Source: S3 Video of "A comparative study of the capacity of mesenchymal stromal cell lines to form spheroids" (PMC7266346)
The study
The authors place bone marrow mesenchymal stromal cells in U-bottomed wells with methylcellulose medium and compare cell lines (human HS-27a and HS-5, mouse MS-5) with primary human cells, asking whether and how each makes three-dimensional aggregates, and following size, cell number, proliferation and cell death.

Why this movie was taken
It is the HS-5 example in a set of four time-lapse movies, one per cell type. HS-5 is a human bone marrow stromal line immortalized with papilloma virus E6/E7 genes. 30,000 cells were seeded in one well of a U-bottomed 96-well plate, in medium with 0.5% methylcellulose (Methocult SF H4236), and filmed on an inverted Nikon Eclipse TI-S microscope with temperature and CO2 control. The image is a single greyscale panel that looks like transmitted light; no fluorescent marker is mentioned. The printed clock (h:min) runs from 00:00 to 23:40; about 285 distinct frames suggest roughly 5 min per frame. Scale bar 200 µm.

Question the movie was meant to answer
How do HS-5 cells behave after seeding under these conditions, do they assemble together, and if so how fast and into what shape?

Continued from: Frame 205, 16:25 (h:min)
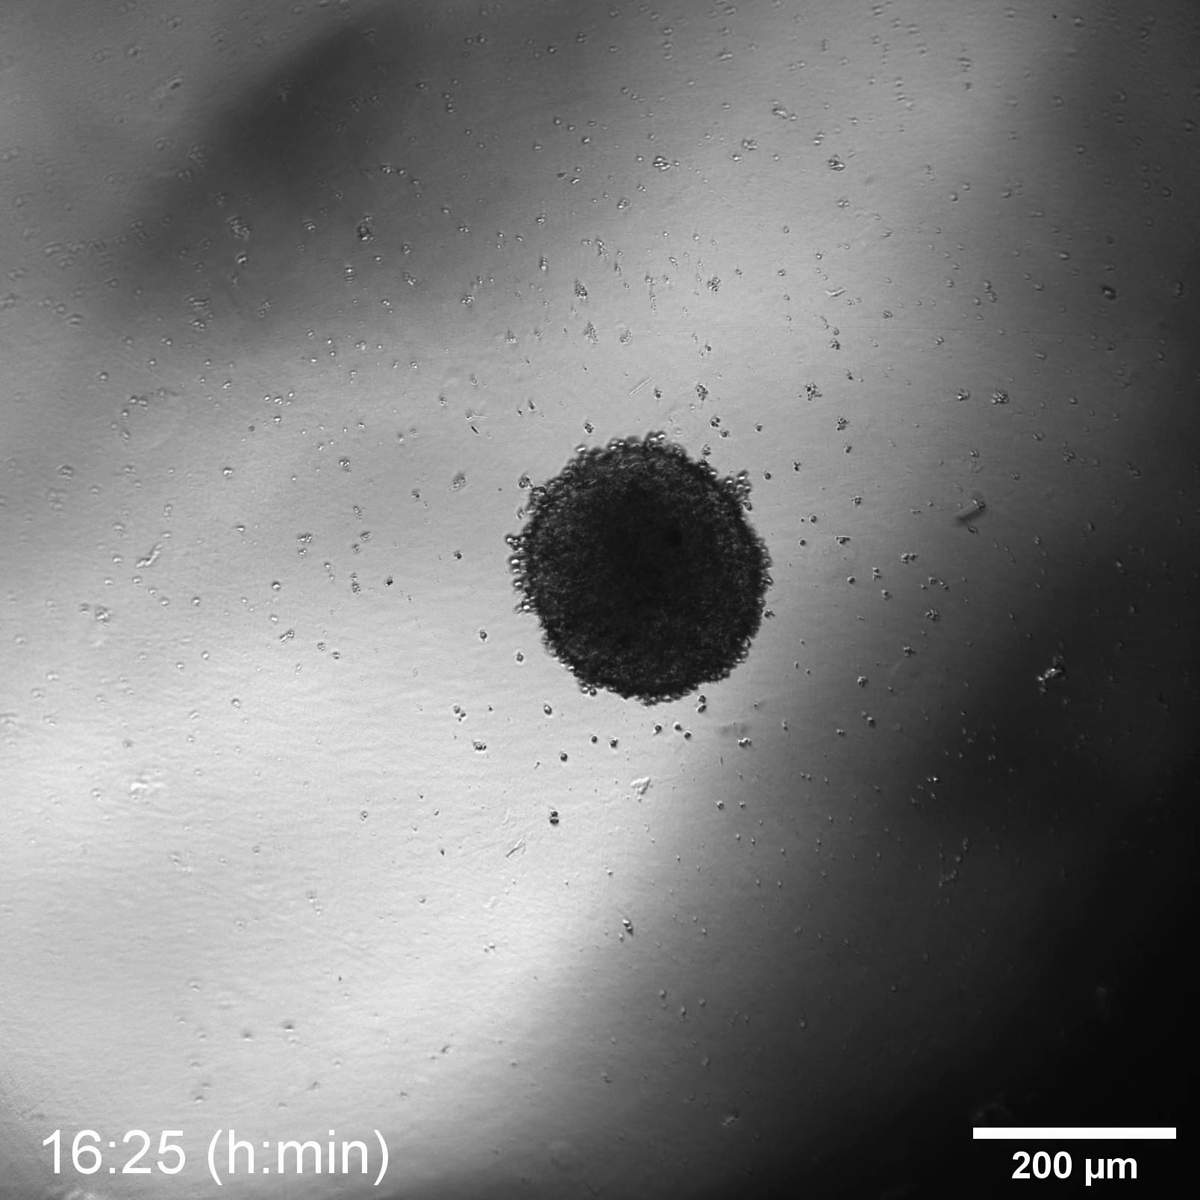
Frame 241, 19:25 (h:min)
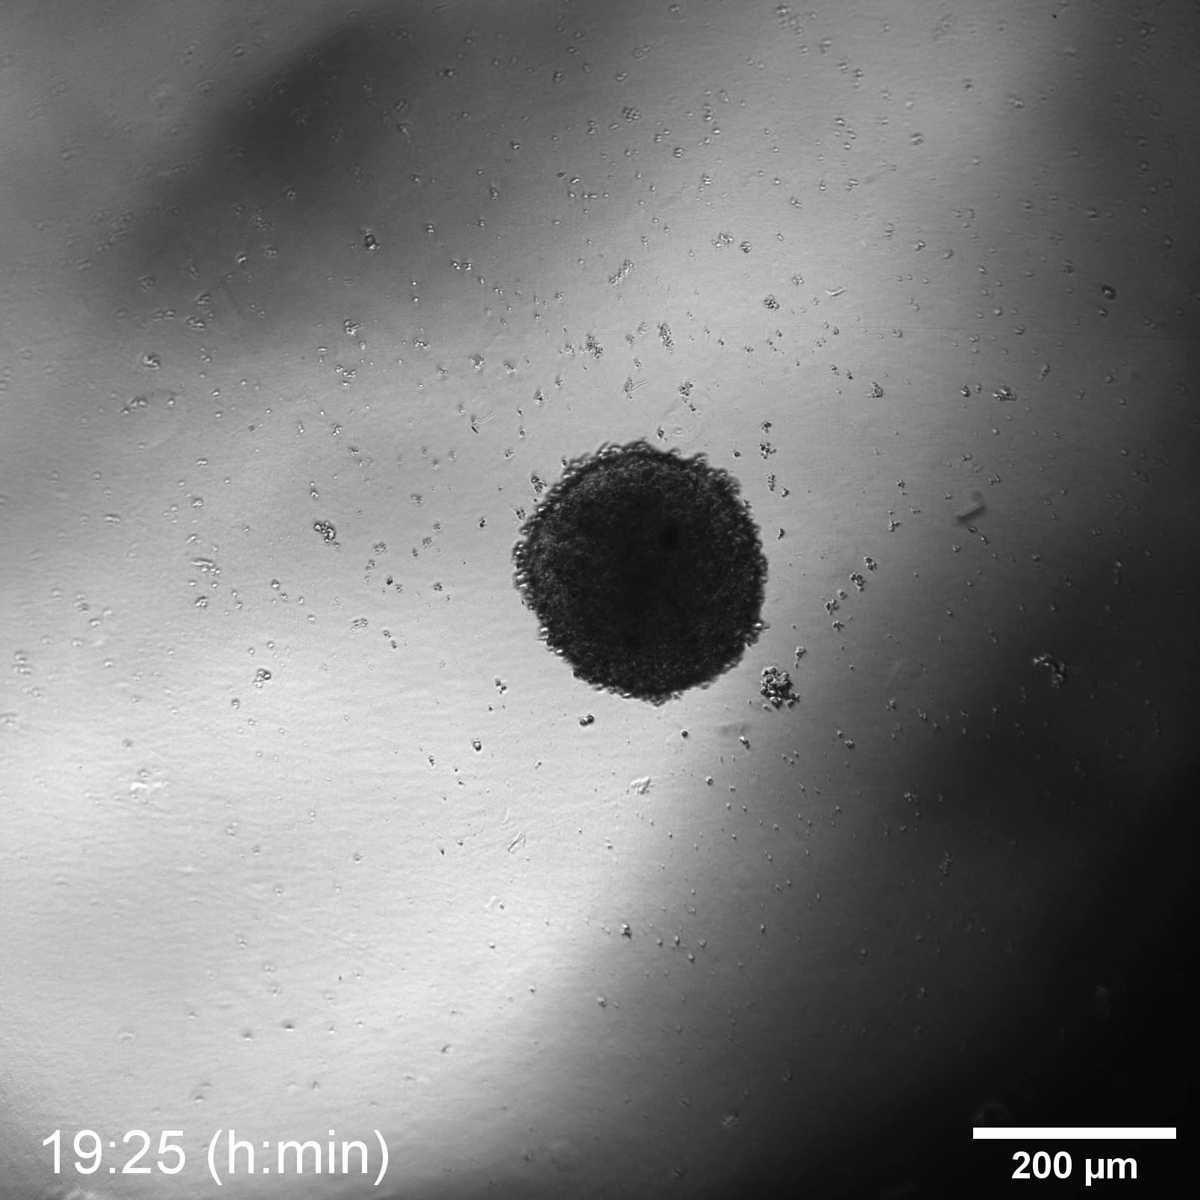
HS-5 cells keep the aggregate near its plateau and tidy its surface, while a few late groups still come down from the slopes. The mass loses only about 4% of its projected area, staying close to 250 by 260 µm. The projection at upper right flattens into the rim, and the bulging cells on the left become less prominent, so slow incorporation under tissue cohesion probably continues. Rim cells still stay individually rounded.

The most informative newcomer is a multicellular clump, about 40 µm across. It slides in from the lower right at roughly 6 µm/min around 17:40, slows through 4 and 2 to under 1 µm/min, and from 18:55 nearly stops about 20-30 µm short of the rim. Another clump on the left slows from about 3.5 to 2 µm/min. This fits gravity losing force as the floor flattens. The stalled clump suggests that the aggregate exerts no effective pull across even a small gap: joining probably requires contact.

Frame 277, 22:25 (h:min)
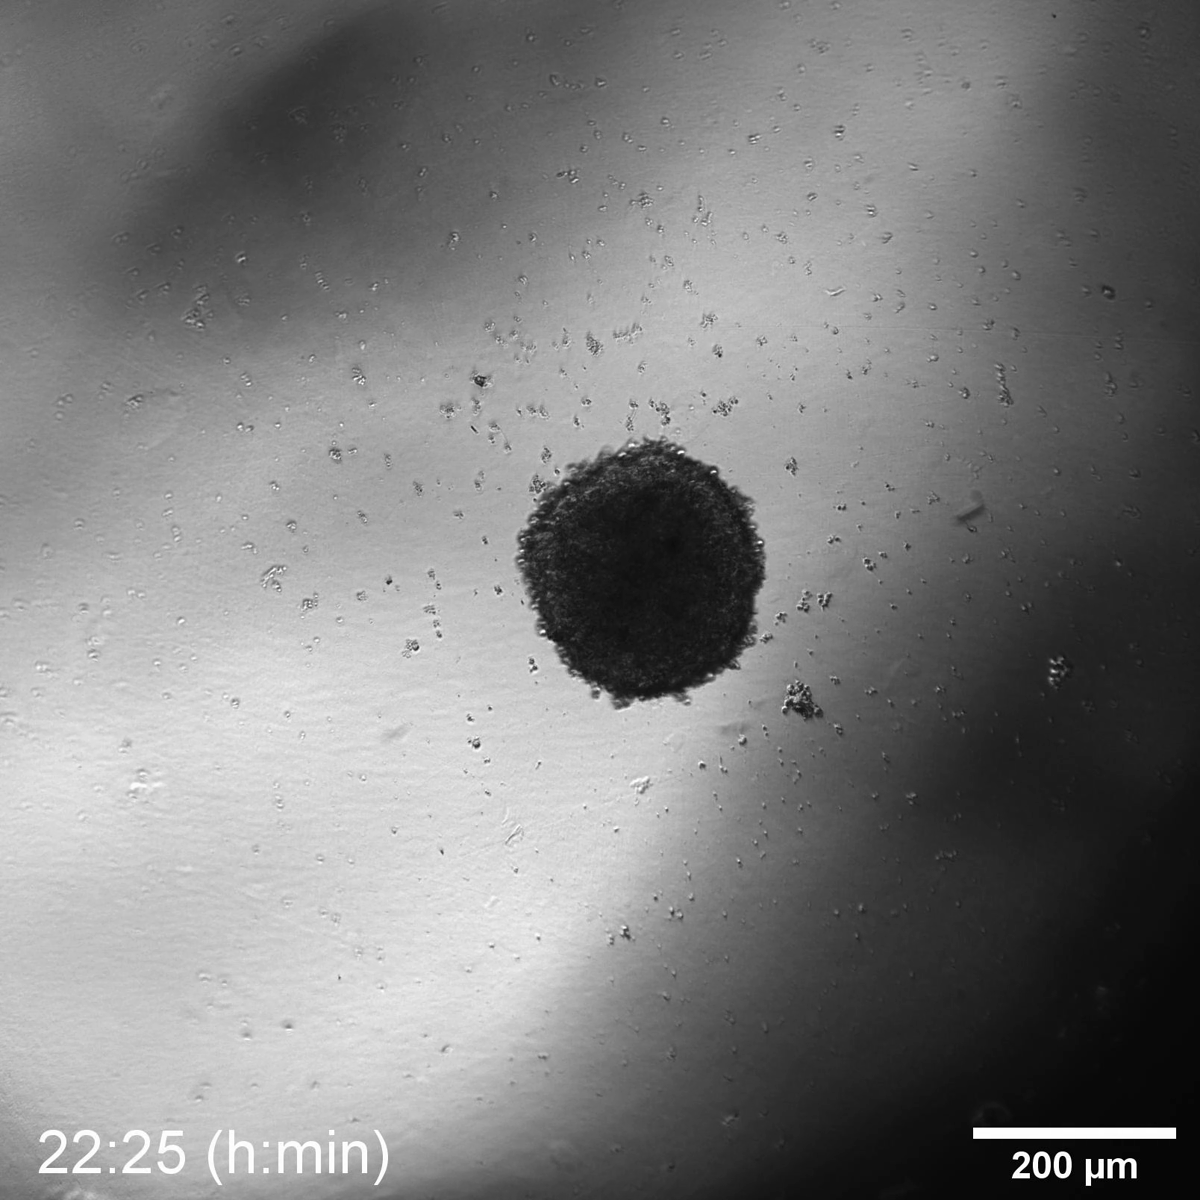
HS-5 cells hold the aggregate at its plateau, and it still absorbs newcomers that reach its rim. It remains about 240-245 by 255-260 µm, and the embedded clump barely moves. Cohesion and packing resistance therefore look balanced, although a constant outline cannot exclude slow division, cell loss or thickening.

The left-hand cluster shows how recruitment ends: it slows from about 1.8 to 0.7 µm/min, touches the rim by 21:55 and is no longer distinct by 22:25. That steady slowing, without acceleration near the aggregate, fits sliding onto a flatter floor. Adhesion probably takes over at contact. A clump descending from the upper left also slows, from about 1.2 to 0.7 µm/min.

The stalled lower right clump drifts roughly 25 µm away, widening its gap, which strengthens the case against long-range pull. Small groups around it on the same side still creep inward, at about 7-11 µm per hour, so a common flow or floor tilt is unlikely to carry it off. Its own rearrangement or grip on the floor could do so, but that is a guess. Rim cells remain rounded, with small tags at the lower margin, probably recent arrivals.

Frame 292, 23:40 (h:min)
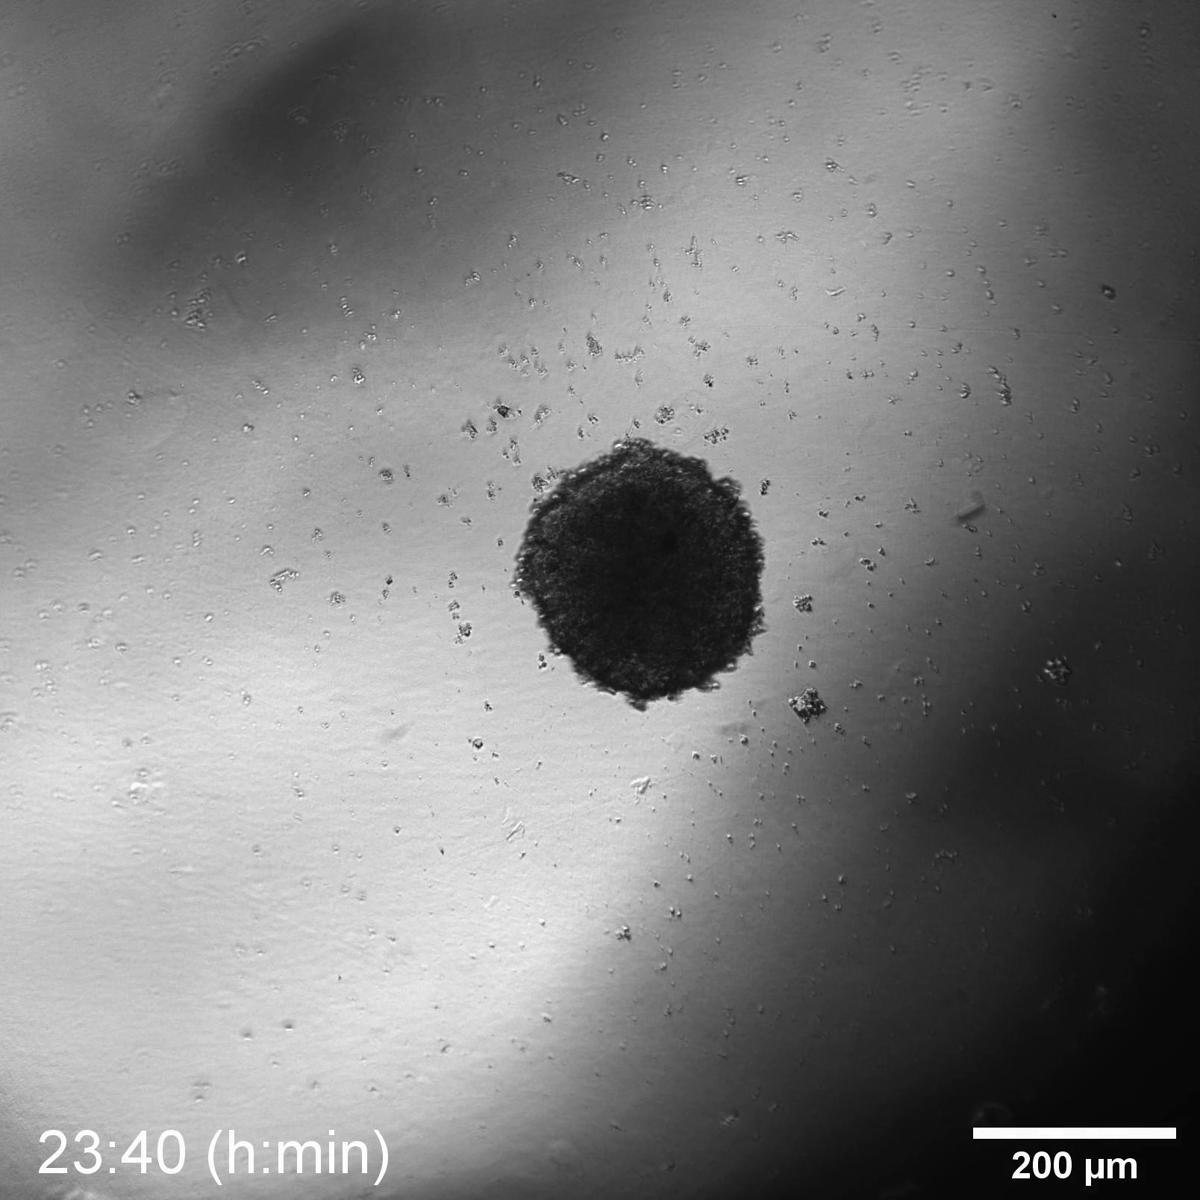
HS-5 cells end the movie as one stable, compact aggregate, still about 245 µm wide and 255-265 µm long, with recruitment now very slow. Along the lower and left rim, tags and bright cells shift about 15-25 µm in the same rotational sense, while the deep clump hardly moves. Surface cells may therefore still slide over a quieter core, or the mass may be turning slightly.

Around it, leftover cells repeat the early assembly in miniature: two small groups right of the aggregate fuse by about 23:05, and the stalled lower right clump becomes more compact yet drifts another 8 µm or so away. Contact-dependent cohesion explains this better than long-range pull. Most other free cells still creep inward, typically at 10-20 µm per hour, and the upper left clump approaches at about 0.5 µm/min, so the supply is slow and sparse, but not cut off.

HS-5 cells thus assemble by gravity-driven collection, then compaction, probably through adhesion and cortical tension, nearing final size by about 13 h. Rim cells remain rounded; true sphericity, division and viability remain unresolved.

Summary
HS-5 cells assemble in two overlapping phases: passive gathering, then cohesive compaction. At 00:00 they are separate, round cells, many still out of focus at other depths. By about 00:30 cells on the curved wall already slide inward at 3-5 µm/min, and by 01:05 they have joined into loose patches. Sliding reaches about 10-12 µm/min near 01:15, probably under gravity because dark debris keeps pace, and by 01:45 the patches form a porous raft. Between 02:15 and 05:35 the raft shrinks from roughly 780 to 400 µm, its pores close and its interior darkens, so cells probably stack. From about 03:45 the edge lifts or folds upward in places, so contacts already carry force; arms and lobes withdraw and the outline rounds between 05:35 and 10:25. Adhesion plus cortical actomyosin tension is the likeliest cause, but neither molecule is visible. In mouse fibroblasts in U-bottomed wells, initial gathering survives loss of PKN2 while compaction is delayed along with N-cadherin recovery (PMC7787963), so the two phases can be separated. From about 13:25 the aggregate nears a plateau, ending at about 245 by 260 µm while absorbing a few late groups. Cohesion and packing resistance then appear nearly balanced.

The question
Yes, HS-5 cells assemble, into one main compact, nearly round aggregate within a day. The movie answers clearly on assembly and timing: dispersed cells at 00:00, a nearly continuous raft by 01:35-01:45, a cohesive but ragged sheet at 04:10, a rounded mass by 10:25, and little further shrinkage from 13:25 to 23:40. Small leftover groups remain outside. In the companion movies, HS-27a, MS-5 and primary cells also form one main mass but end with smoother outlines; MS-5 stays oval and primary cells compact sooner, although their first frame is already further settled. It answers only partly on shape, because the view from below shows a round outline with bulging rim cells but cannot distinguish a sphere from a thick disc; in two mouse mammary lines, aggregates were discoidal at 24 h and spherical only by 48 h (PMC6361217). One well cannot show reproducibility, and the movie does not resolve mechanism, proliferation or viability.

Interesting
First, the upper lobe withdraws while the right notch fills (07:25-10:25), suggesting tissue-like surface tension. I am moderately confident. Blebbistatin, cadherin or integrin blockade, and aggregate-fusion assays would test it.

Second, the lower right clump stalls 20-30 µm from the rim, then drifts away while most small groups around it still creep inward. Joining therefore probably requires contact; in the primary-cell movie, satellite clumps also remain distinct close to the main mass for many hours. I am fairly confident that there is no effective long-range pull, but not about what moves this clump. Tracking it, testing viability, and gently pushing it into contact would help.

Third, 30,000 cells of about 10 µm diameter would occupy roughly twice the volume of a 250 µm sphere, whereas the layer of cells visible in the early raft, about 5,000, would fill only a third of one. So either much of the raft is stacked out of view, or fewer cells joined and the aggregate is a flattened disc. Confidence is low, because cell size and count are rough estimates and the field excludes much of the well. Side-view or light-sheet imaging, with cell counts after dissociation, would test this.

